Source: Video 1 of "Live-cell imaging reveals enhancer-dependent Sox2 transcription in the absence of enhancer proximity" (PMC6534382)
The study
The authors label the Sox2 gene and its distal enhancer, the Sox2 Control Region (SCR), in living mouse embryonic stem cells, and follow their positions in 3D over time together with Sox2 transcription.

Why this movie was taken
It is part of the first description of the labelled locus in proliferating cells, used when deciding which loci are suitable for tracking. The cells are 129/Cast F1 hybrids with both labels on the 129 copy of the chromosome only. A cuO array 8 kb from the Sox2 start site is bound by CymR-GFP (left, green, "Sox2"); a tetO array about 5 kb beyond the SCR is bound by TetR-tdTomato (middle, magenta, "SCR"). Right: merge, with overlap white. Each image is a maximum projection of a spinning-disk confocal stack (21-28 planes, 0.3 µm apart), taken every 20 s according to the methods. The printed clock runs from 0:00 to 26:00, read as min:s. Scale bar 1 µm.

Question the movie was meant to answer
What does the signal at each labelled site look like in a single nucleus, and does it change over time?

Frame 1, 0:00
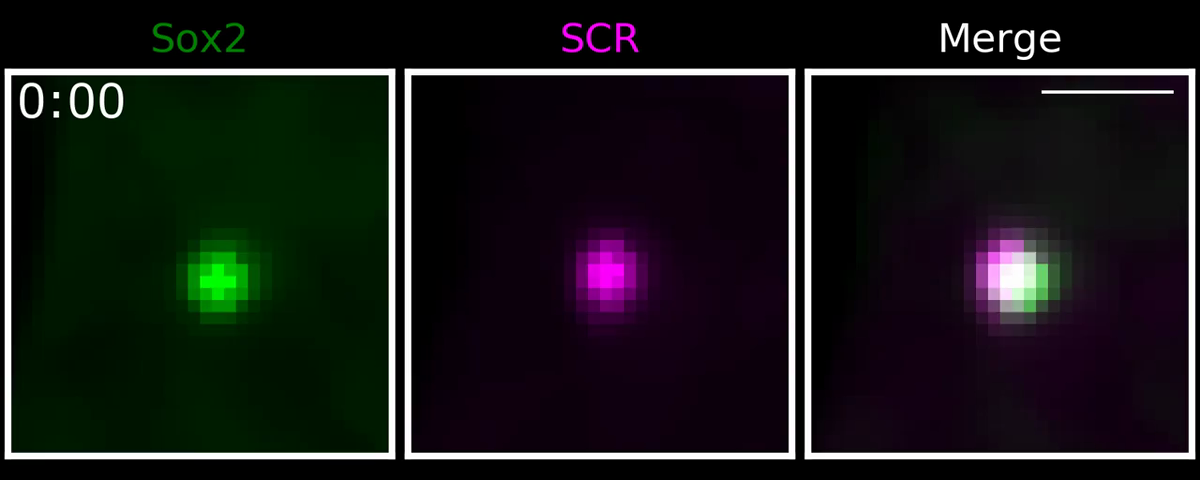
In this mouse embryonic stem cell, Sox2 is held under the control of a distal enhancer, the SCR. Sox2 encodes a transcription factor needed for pluripotency, and other work places the SCR roughly 100 kb downstream and shows that it drives most Sox2 expression in these cells. How such an enhancer reaches its promoter, whether by stable looping, brief encounters or action at a distance, is what the labels were built to test. CymR-GFP and TetR-tdTomato bind arrays beside each element, so they report where the DNA is, not whether the gene is being transcribed.

At the start, each element forms one compact focus, and the two largely overlap, with centres offset by only about 0.1 µm. The chromatin fibre therefore keeps gene and enhancer in the same small nuclear neighbourhood, but foci this size are diffraction-limited and the projection hides separation in depth, so the overlap does not show contact. Weak diffuse CymR-GFP around the locus is probably unbound repressor in the nucleoplasm.

Because only the 129 chromosome is tagged, one focus per label fits an unreplicated locus. It could equally be two sister copies too close to resolve, which is possible in cycling cells; later frames may tell these apart.

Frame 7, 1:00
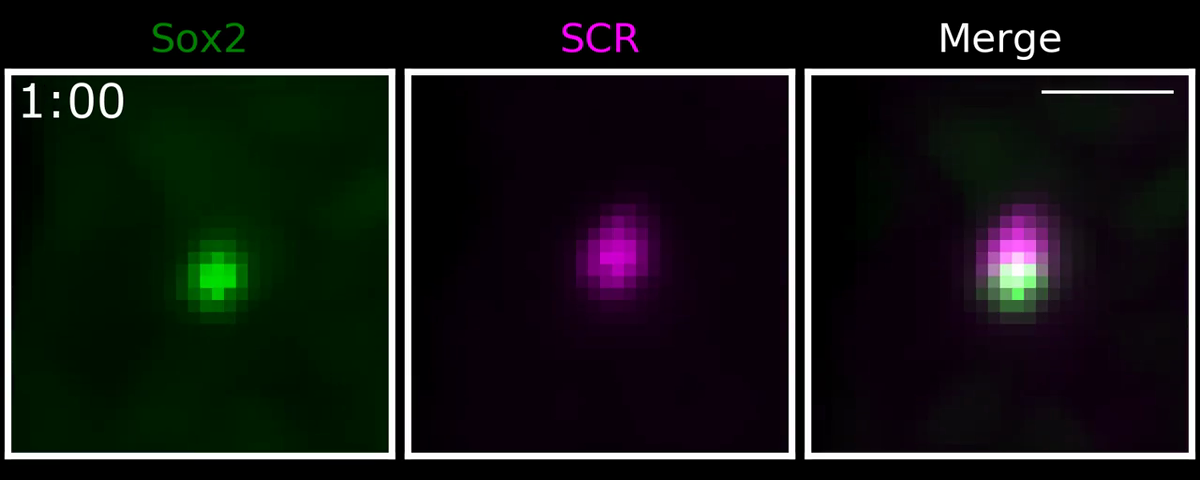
The gene and its enhancer shift relative to each other within a minute, so this stretch of chromatin behaves as a flexible, jostling polymer rather than a rigidly locked pair. The SCR focus passes over Sox2 to nearly coincide, then moves off along a different axis. Their centres end about 0.15 µm apart in projection, with the foci still overlapping. The view is kept centred on Sox2, so the gene looks still by construction and only movement of one element relative to the other can be read; which end moves is unknown. Thermal motion of a tethered fibre, perhaps with ATP-dependent agitation, probably suffices. Rotation of the locus could also change the projected spacing without changing the true distance.

TetR-tdTomato has dimmed and its focus is broader, elongated along different directions in successive images. Motion during the stack or spreading of the array could explain this; closely paired sister copies remain possible, but no second focus separates. The dimming may be bleaching, and neither change reports Sox2 transcription.

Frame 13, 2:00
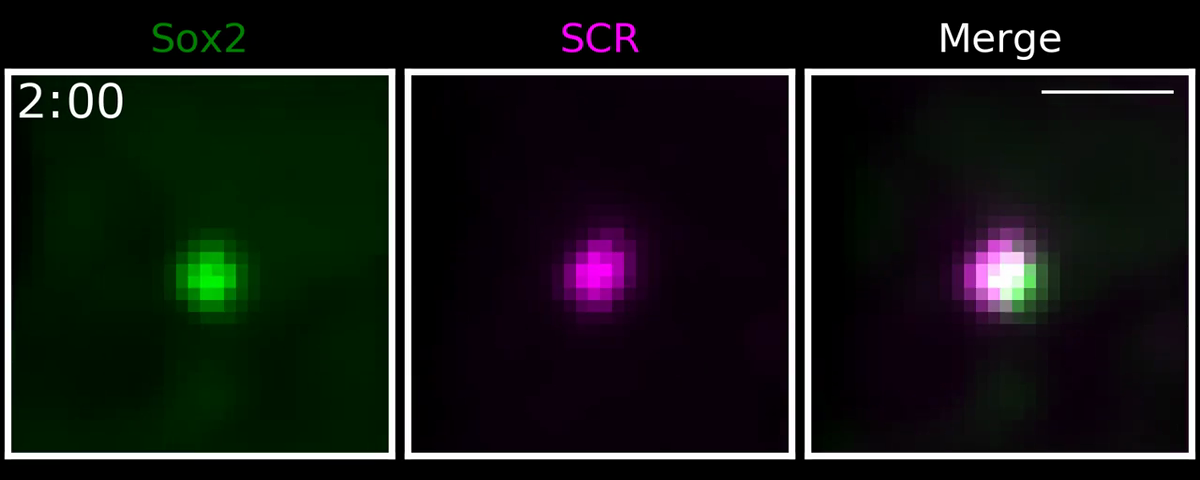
The enhancer end of the locus swings around to another side of the gene and draws slightly closer, as expected if the fibre between them is loose enough to explore many conformations but tethered enough to stay local. Over successive images the SCR centre moves about 0.15 µm relative to Sox2, the axis between them turns by roughly 60°, and their projected separation falls from about 0.15 to 0.1 µm. The steps share a direction, but so few are compatible with random, constrained motion. Because the axis turns more than the spacing changes, rotation of the locus could account for much of this. The closer approach is still below the resolution of the foci and does not show enhancer–promoter contact.

TetR-tdTomato is brighter and more compact again, so bleaching, suggested earlier, cannot be the main cause of its dimming. Array unfolding and refolding, or motion and focus during the stack, fit a reversible change better. Each element still forms one focus, giving no evidence of separated sister copies.

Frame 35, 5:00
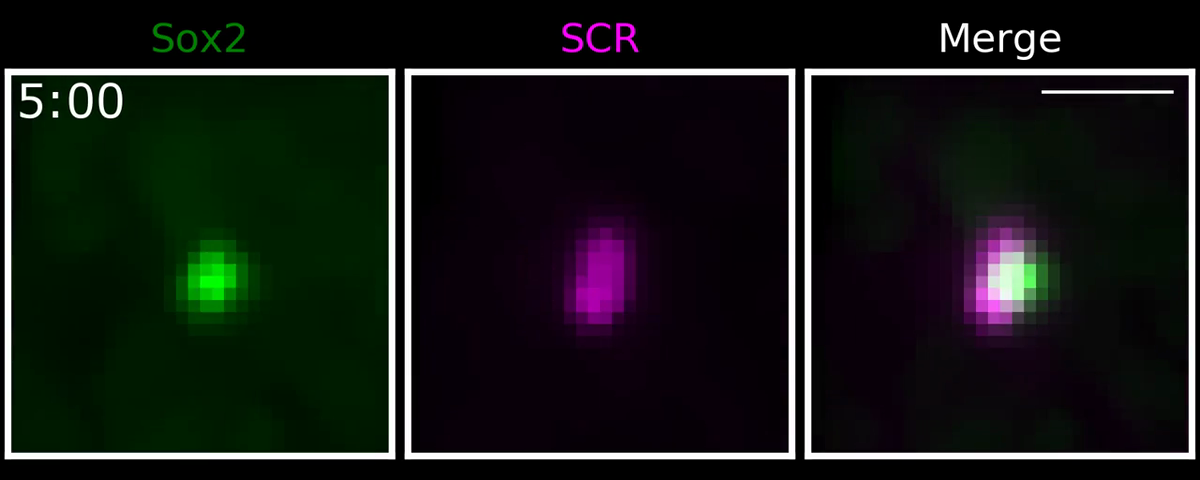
The enhancer end of the locus now takes a stretched form while the gene end stays compact, so the two sites differ in local organisation. From about 3:00 the TetR-tdTomato signal draws out into a rod roughly 0.7 µm long and dims at its peak as it spreads. It briefly becomes compact and bright again after 4:00, then is elongated at 5:00, whereas the CymR-GFP focus stays round.

The repeated, similar axis makes chance blur less likely. Two replicated SCR copies, partly resolved while their Sox2 copies remain close, would fit, so the earlier finding of no evidence for sister copies needs softening. Stretching of a single tetO array, or SCR movement during the stack, remains possible. Drift of the whole nucleus should have smeared both labels if they were imaged together.

The elements stay tethered, with projected spacing fluctuating between roughly 0.1 and 0.2 µm and no lasting separation or approach. If the SCR is duplicated, its centre is an average, making that distance ambiguous.

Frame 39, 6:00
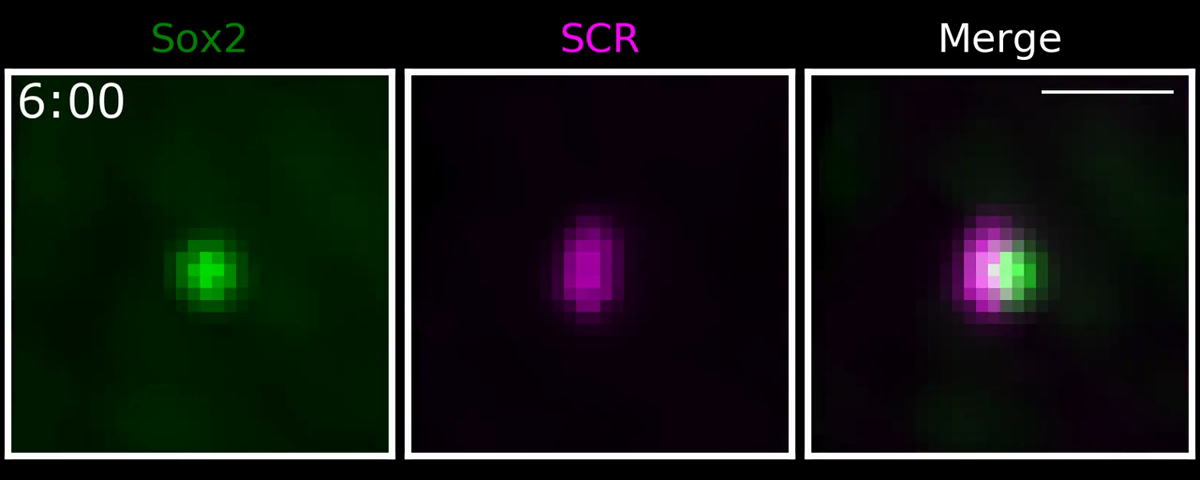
The gene and its enhancer remain tethered neighbours, and the enhancer end keeps its elongated form, which makes it look like a persisting arrangement of the chromatin rather than a passing fluctuation. TetR-tdTomato stays drawn out in every image of this interval, its long axis turning only slightly, while the CymR-GFP focus stays round. Blur is therefore less likely. Replicated SCR copies held close together, probably by cohesin, would fit, as would a single extended tetO array; no gap appears between two copies, so the images cannot decide.

The SCR centre moves slightly further from the gene along the same flank. Their projected spacing goes from roughly 0.1 to 0.16 µm, and overlap shrinks. That change is under a pixel and within the earlier range, so it fits continued constrained jostling, not release of a loop.

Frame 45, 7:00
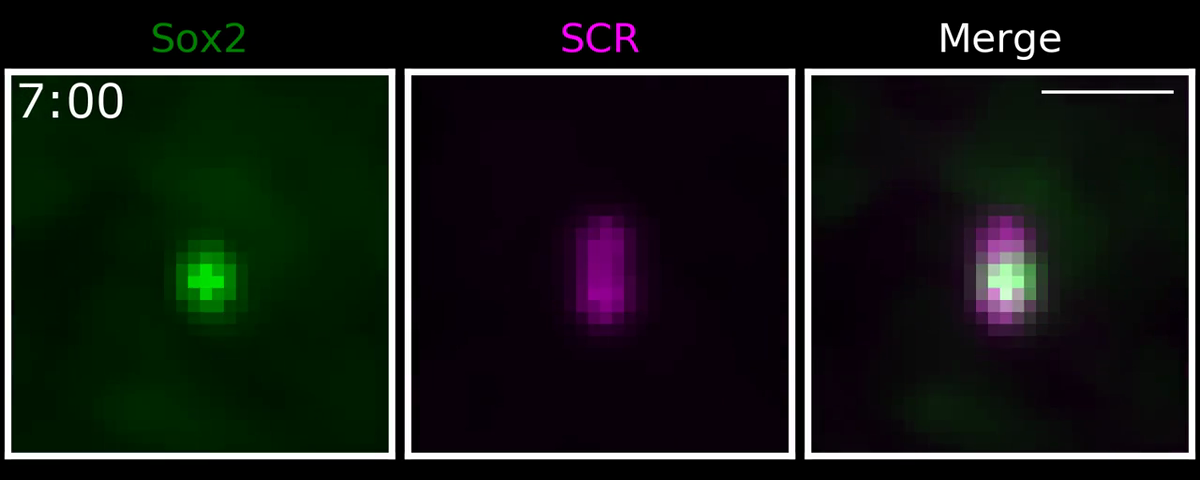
The enhancer end of the locus contracts and then re-extends within tens of seconds, while the gene end stays compact. The TetR-tdTomato focus tilts and shortens to a short oval, then draws out to about 0.8 µm by 7:00, as long as any rod so far, while CymR-GFP remains round. This weakens my earlier reading of a persisting elongated arrangement: the shape is recurrent but reversible. Two sister SCR copies drawing together and apart would fit, as would one flexible tetO array, or a rod turning toward the viewing axis and back, since projection would make it look compact. The rod is now slightly brighter at one end, but without a gap, so sister copies remain unproven.

The SCR centre also moves about 0.1 µm back onto Sox2, and the spacing falls to about 0.04 µm in projection, within the earlier jostling. Because the SCR signal extends beyond Sox2 on both sides, overlap with its middle need not mean the enhancer has approached the promoter.

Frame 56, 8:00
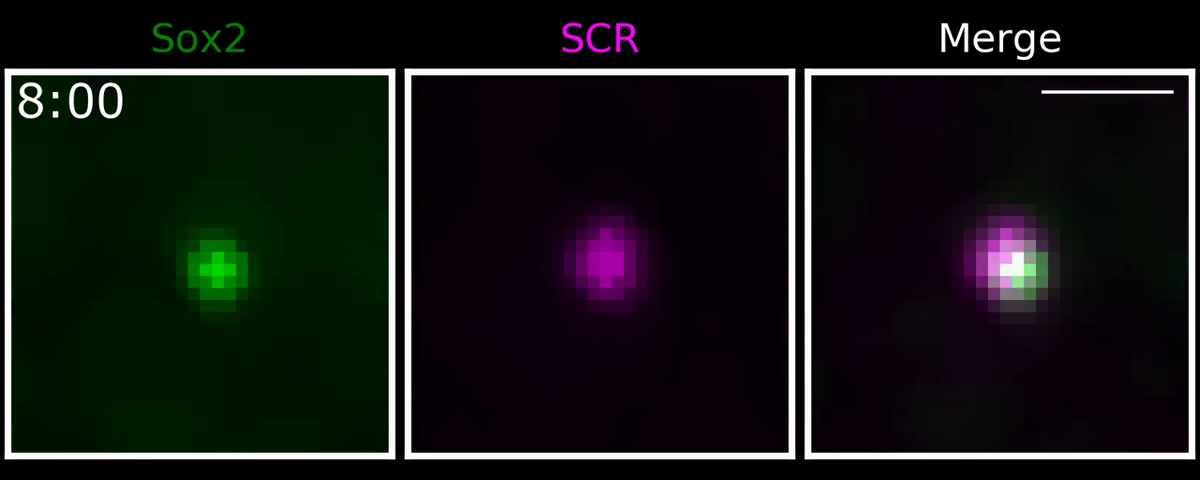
The enhancer end of the locus briefly resolves into two sites and then draws back together, the strongest evidence so far that this SCR has been replicated. Soon after 7:00 the TetR-tdTomato rod separates into two dim foci about 0.5 µm apart, joined by weaker signal. It then shortens, tilts, and is nearly round and brighter by 8:00. Two sister copies, probably held by cohesin nearby, would behave this way, their light adding up when they overlap. One stretched tetO array with two clumps is less likely but not excluded, and the pair could also have rotated toward the viewing axis.

CymR-GFP stays a single round focus, so any sister Sox2 copies remain unresolved. At the widest split, Sox2 lies between the SCR foci, roughly 0.25 µm from each, so the small centre-to-centre spacings I gave for elongated SCR signals probably understated the gene–enhancer separation. The 0.1 µm spacing at 8:00 shows proximity, not contact.

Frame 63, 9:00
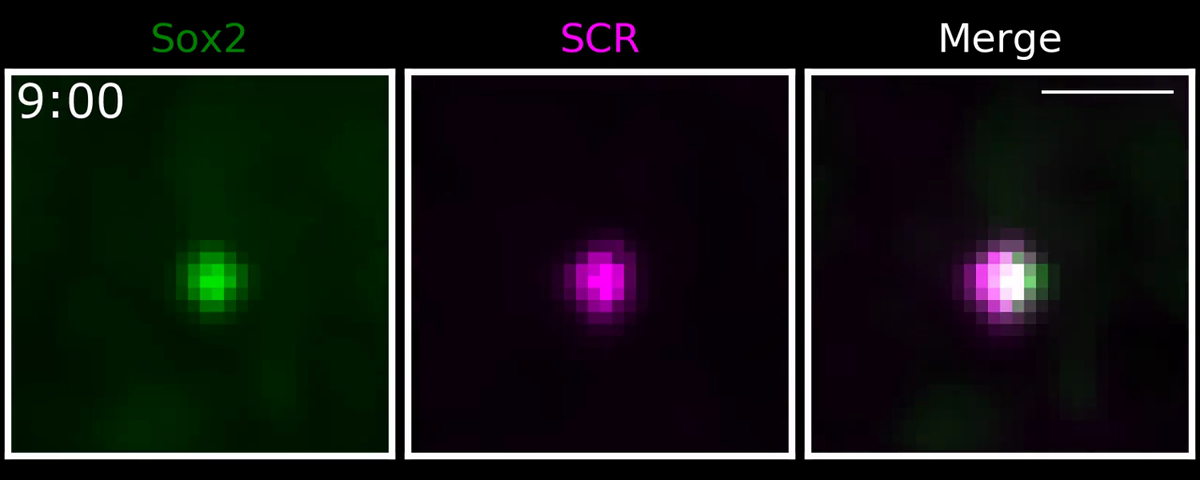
The enhancer end of the locus stays drawn together for the whole interval, so the split seen soon after 7:00 was transient. TetR-tdTomato remains one focus in every image, slightly oval at first, then at its most compact and much brighter. Two sister SCR copies coming into register, their light adding up, would look like this, but so would one tetO array folding up tightly. Lining up along the viewing axis would also look compact but should brighten less, because the projection keeps only the brightest plane. Replication is therefore neither strengthened nor excluded.

With the SCR compact, its centre is easier to interpret. The projected gene–enhancer spacing goes from about 0.10 to 0.12 µm, falls to near-coincidence in the next image, then opens to about 0.09 µm. The close approach does not persist, which fits constrained jostling rather than a locked loop, though differences this small approach localisation error and depth is hidden.

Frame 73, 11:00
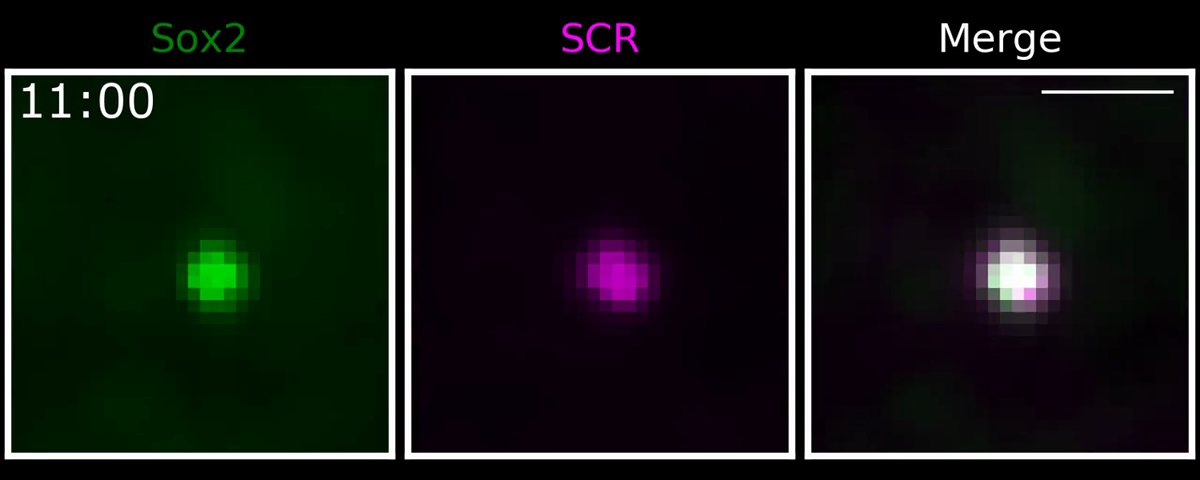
The enhancer end of the locus makes a short excursion away from the gene and returns, the sort of wandering expected of a flexible fibre whose ends stay tethered by the DNA between them. The SCR focus nearly overlies Sox2 around 10:00, then slips to one side until their projected centres are about 0.15 µm apart. By 11:00 it has moved back onto the gene, its last step covering about 0.13 µm relative to Sox2. Near-coincidence has now come and gone more than once, so a permanently locked loop looks less likely, although depth is hidden and overlap still does not show contact.

The SCR stays a single focus, at most slightly oval along changing axes, so the earlier split has not recurred. By 11:00 TetR-tdTomato is round yet dimmer, so compactness alone does not set its brightness as I implied; focus, bleaching or TetR exchange may contribute.

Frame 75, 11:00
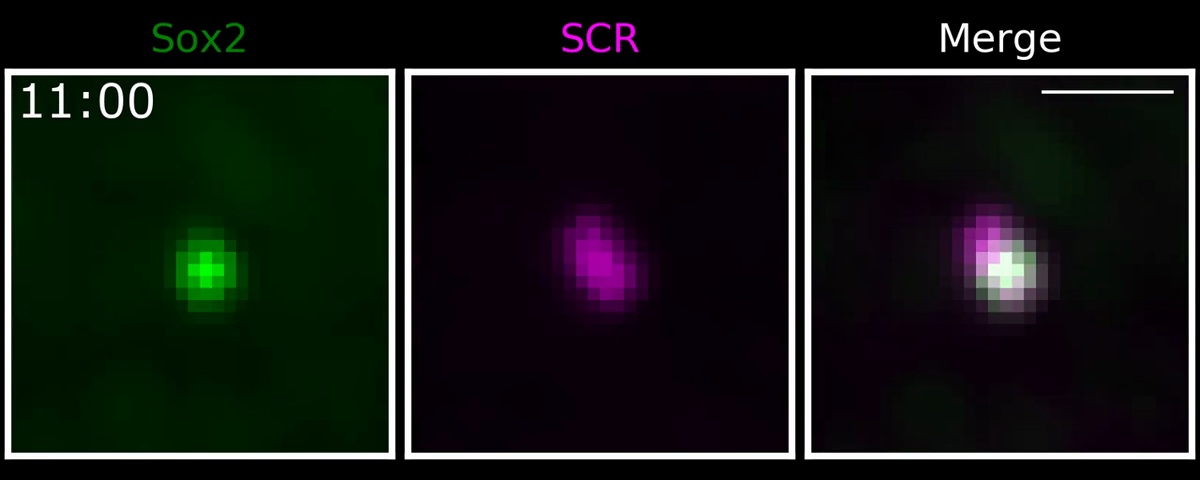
The enhancer end of the locus stretches out again within a single time step, probably about 20 s, so its compact form was only one state of a structure that keeps changing shape. The TetR-tdTomato focus goes from nearly round to a rod roughly 0.6 µm long and slightly dimmer at its peak. One part stays over Sox2, while the other reaches about 0.3 µm to one side.

Two sister SCR copies drifting apart would spread the light this way, with one copy near the gene and the other further off, but one tetO array unfolding would too. No gap appears. SCR motion during the stack could also contribute to this single image, although Sox2 stays a single round focus.

The SCR centre moves off the gene by less than 0.1 µm, within earlier jostling, but that average hides the rod's lopsided reach.

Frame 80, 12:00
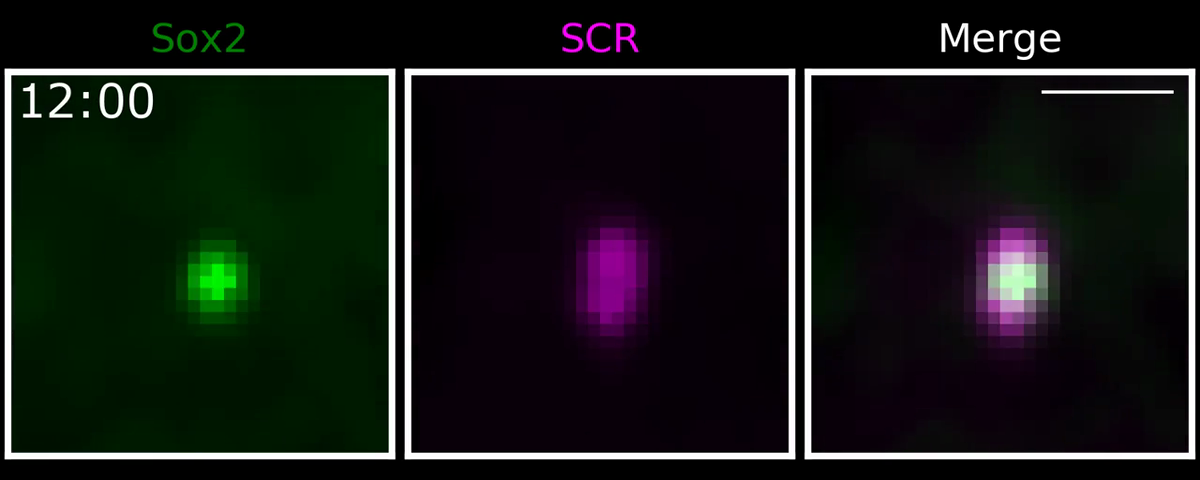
The enhancer end of the locus stays extended and swings round until it straddles the gene, so this stretch was more than the momentary smear I allowed for at 11:00. In successive images the TetR-tdTomato rod lengthens to about 0.75 µm, dims at its peak, and turns by nearly 40°. Its lopsided reach evens out, and by 12:00 SCR signal extends beyond Sox2 at both ends.

This resembles the arrangement at the brief split after 7:00. Two sister SCR copies lying either side of the gene would produce it, probably kept near each other by cohesin, but no gap appears and one extended tetO array remains possible.

Sox2 remains a single compact focus, which makes smearing of the whole locus unlikely. The projected centres nearly coincide at 12:00, but only because the rod is centred on Sox2; this is not evidence that the enhancer has closed on its promoter.

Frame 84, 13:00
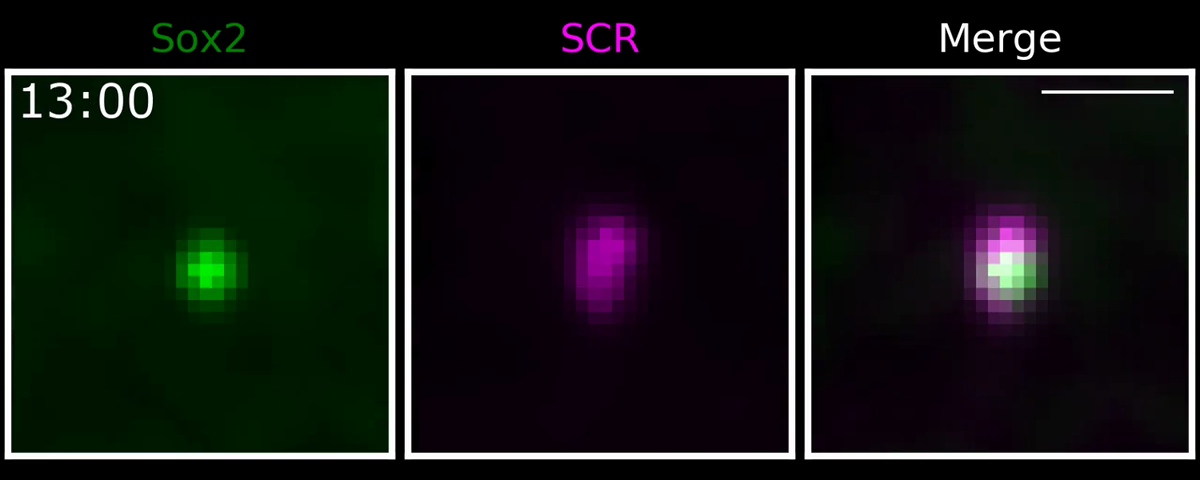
The enhancer end of the locus stops straddling the gene evenly and gathers more of its signal to one side, so the symmetrical arrangement at 12:00 was short-lived. The TetR-tdTomato rod first slips slightly sideways, leaving one flank of Sox2 uncovered, then shortens to about 0.6 µm, tilts and brightens at the end further from the gene. A dimmer tail still lies over Sox2 and just past it.

Two sister SCR copies drawing partly together, or sitting at different depths, could give this uneven rod, as could one tetO array compacting at one end. No gap appears, so the images still do not decide.

CymR-GFP stays a single compact focus. The projected centres open from near-coincidence to just under 0.1 µm, within earlier jostling, which does not show the enhancer leaving its promoter.

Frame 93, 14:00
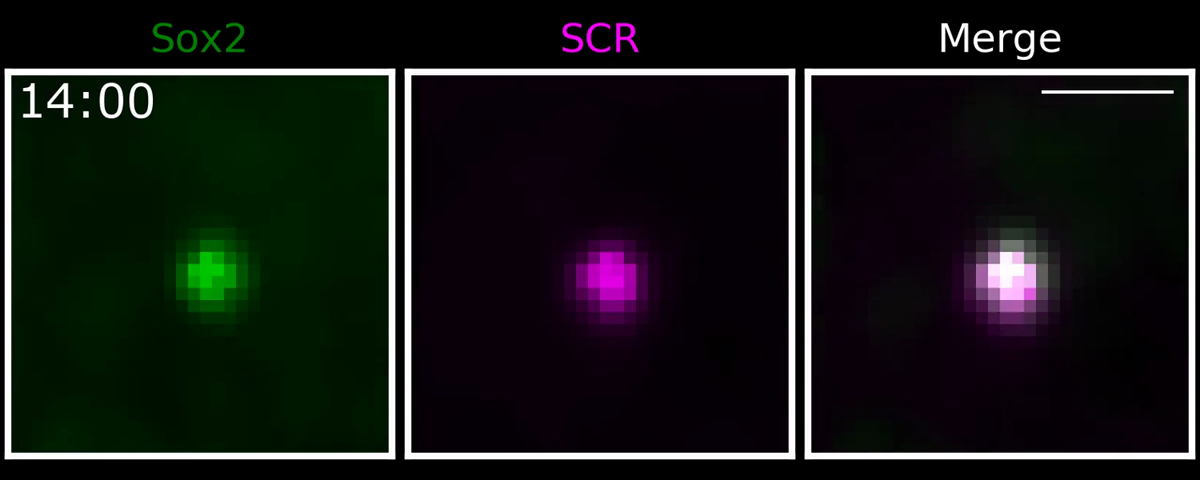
The enhancer end of the locus folds back into a compact state, so the extension that began at 11:00 was another reversible episode, not progressive separation of two copies. The TetR-tdTomato rod first shortens to an oval over Sox2. It then tilts the other way, with its centre about 0.13 µm to one side, and within the next step becomes round, bright and nearly coincident with Sox2. By 14:00 it has slipped about 0.05 µm off and dimmed slightly.

Brightening as the shape contracts fits the same label gathering into a smaller spot, whether two sister SCR copies coming into register or one tetO array folding up. A pair turning toward the viewing axis would look similar. This recovery also makes lasting bleaching an unlikely cause of the dimness noted at 11:00.

With the SCR compact, the close spacing is more meaningful than at 12:00, but it already fluctuates and still shows proximity, not contact. CymR-GFP remains a single focus.

